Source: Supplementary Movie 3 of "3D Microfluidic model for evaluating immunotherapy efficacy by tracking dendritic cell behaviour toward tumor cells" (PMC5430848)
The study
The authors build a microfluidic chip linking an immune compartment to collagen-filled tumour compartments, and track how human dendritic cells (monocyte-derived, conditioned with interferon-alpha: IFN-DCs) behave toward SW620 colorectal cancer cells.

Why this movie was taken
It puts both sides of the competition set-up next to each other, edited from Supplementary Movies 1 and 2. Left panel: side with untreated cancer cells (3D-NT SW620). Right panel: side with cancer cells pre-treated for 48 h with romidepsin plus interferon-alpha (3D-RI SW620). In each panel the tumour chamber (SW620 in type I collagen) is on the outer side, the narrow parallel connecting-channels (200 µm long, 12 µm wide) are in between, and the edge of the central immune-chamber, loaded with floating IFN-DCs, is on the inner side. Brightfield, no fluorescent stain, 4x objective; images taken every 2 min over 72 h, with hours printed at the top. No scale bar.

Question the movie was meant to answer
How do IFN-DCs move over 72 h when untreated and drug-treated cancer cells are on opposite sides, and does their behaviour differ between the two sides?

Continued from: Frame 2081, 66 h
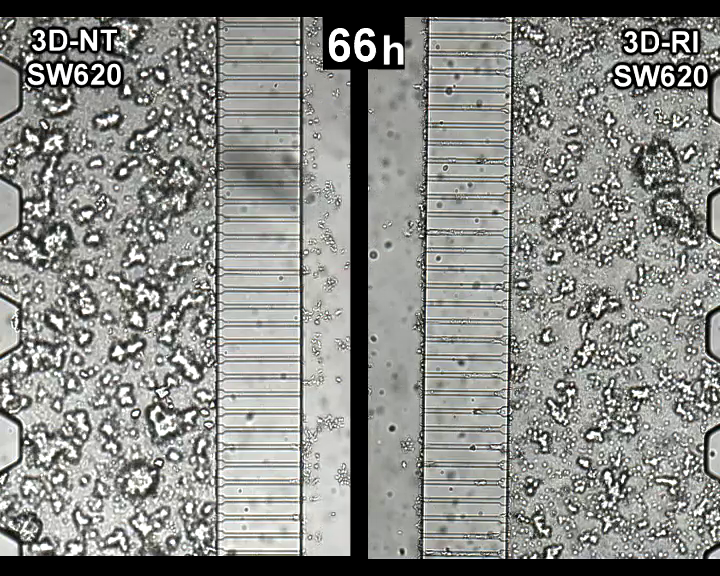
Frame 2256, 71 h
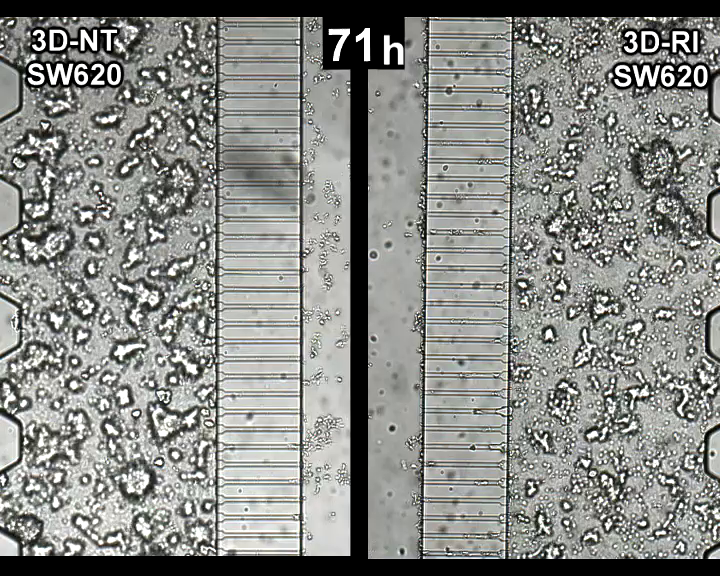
The IFN-DCs on the treated-tumour side still cross occasionally at the end of the experiment, though few remain to cross and most channel occupants barely move. In a lower channel, a single stretched cell enters near 66 h and reaches the cells at the tumour-side end in about 1.5 h. At nearly 2 µm per minute it keeps the pace of the first crossings, so the decline reflects fewer moving cells rather than slower ones. In an upper channel, another reaches the mouth at about 70 h. Overall movement in the channels is only about a quarter of its level near 27 h. Untreated-side DCs merge into a larger loose cluster near the lower entrances, yet their channels stay nearly empty, so the side preference has lasted about 70 h.

Treated SW620 groups keep tightening: the star-shaped one becomes a compact knot, probably through cell–cell tension. A smooth, bright mass swells in one flared lower mouth; it looks more like SW620 cells growing into the opening than DCs. Untreated colonies mainly shift their edges, and those by the outer pillars look more granular. The thin-outlined ovals beside the wedge neither visibly divide nor drift, which weakens my suggestion that they were preparing to divide. Engulfment and killing remain unresolved without labels.

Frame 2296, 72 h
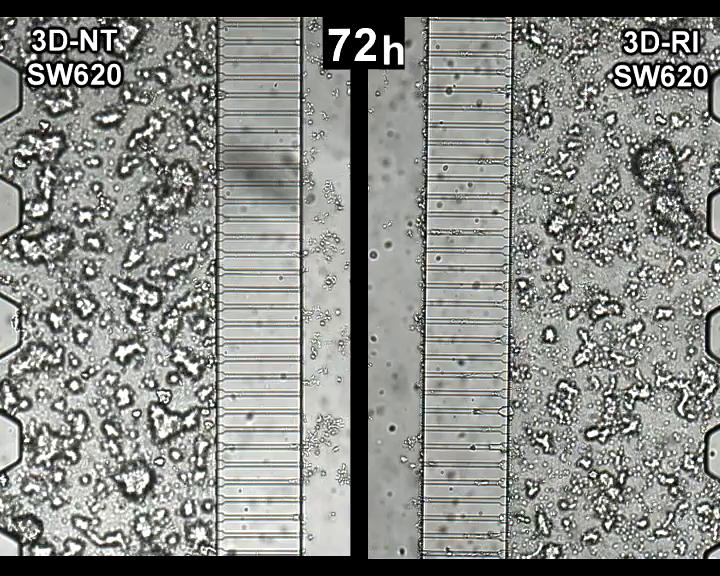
The cells reach the end of the experiment in much the same state, with only local remodelling in this last hour. Among untreated SW620 cells, a smooth, elongated colony midway down the chamber gradually draws into a shorter, lobed mass, and a neighbour above it narrows one arm into a spike. Both fit continuing actomyosin tension within adherent groups, though slight focus drift alters their outlines. The ovals beside the wedge stay put without dividing. Treated SW620 groups broadly keep their arrangement, and their two largest clumps now meet at their rims.

On the treated side, several IFN-DCs remain lodged in channels without advancing, some close to the tumour-side mouths, so exit can be slow or stall even there. Untreated-side DCs reshuffle within loose clusters, still beside nearly empty channels.

Over 72 h, then, motile DCs entered the channels almost only toward treated cells, and cells that are very probably DCs spread from there into the collagen. This is consistent with a drug-induced attractant. The early supply bias cannot explain all of it, because the untreated wall was as crowded from about 18 h, but whether DCs engulfed or killed cancer cells cannot be judged here.

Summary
IFN-DCs are motile antigen-presenting cells that can crawl up gradients of soluble cues, here through channels little wider than themselves. Within the first half hour they piled up at the treated-side entrances, probably helped by loading flow. From about 1 h, stretched cells entered those channels; one crossed the 200 µm in just under 2 h, about 2 µm per minute. Traffic built to about 27 h, then thinned; late cells crossed at a similar pace, but most channel occupants had stalled. Thin, fast-reshaping cells, very probably DCs, appeared inside the treated collagen within the first 10 h, became plentiful by 27–37 h and spread some 200 µm inward by 45 h. Untreated-side DCs elongated, gathered near their wall and regrouped throughout, but their channels stayed nearly empty.

Untreated SW620 cells went from scattered and round to chains by 27 h and lobed colonies by 45 h, probably through division, adhesion and actomyosin tension. Those colonies later fused, contracted and in one case probably split. Treated cells stayed in smaller groups, consistent with restrained growth, but gathered slowly and steadily from about 30 h, and their two largest clumps met by 72 h.

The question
The movie answers this largely. DC behaviour clearly differs: at 27 and 45 h, stretched DCs occupy many treated-side channels and probable DCs crawl beyond them, while untreated-side DCs sit in loose groups beside almost empty channels. The difference persists at 72 h. Untreated-side DCs move, and from about 18 h they crowd their wall at least as densely as on the treated side, so neither immobility nor the early supply imbalance explains it. A cue from treated cells is the likeliest reason. In earlier work, romidepsin with interferon-alpha raised release of the danger signal HMGB1 from SW620 cells (PMC5041985), one candidate among several. Limits remain: one device, two breaks in the recording (27 and 54 h) where position and focus jump, and no labels, so lasting contact, engulfment and killing cannot be judged.

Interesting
Untreated-side DCs cluster for days beside open channels. Homotypic adhesion might hold them, or they might lack a directional cue. The clustering is clear, its cause unknown. Blocking integrins, or adding treated-cell medium to that tumour chamber, would separate these.

Treated-side DCs form end-to-end files, and many later stall, some near the tumour-side mouth, while an occasional cell still crosses at full speed. Leaders might ease the way for followers, while stalled cells could be jammed, exhausted or dead. I am confident of the files and the slowing traffic, not of the cause. Nuclear and viability dyes with single-cell tracking would tell, alongside myosin inhibition.

Treated SW620 cells gather over the same hours that DCs spread among them. This could be growth resuming as the drugs wear off, contraction of existing cells, or an influence of the arriving DCs. The gathering is clear; the cause is a guess. A nuclear reporter with EdU and a caspase dye, with and without DCs, would distinguish these.

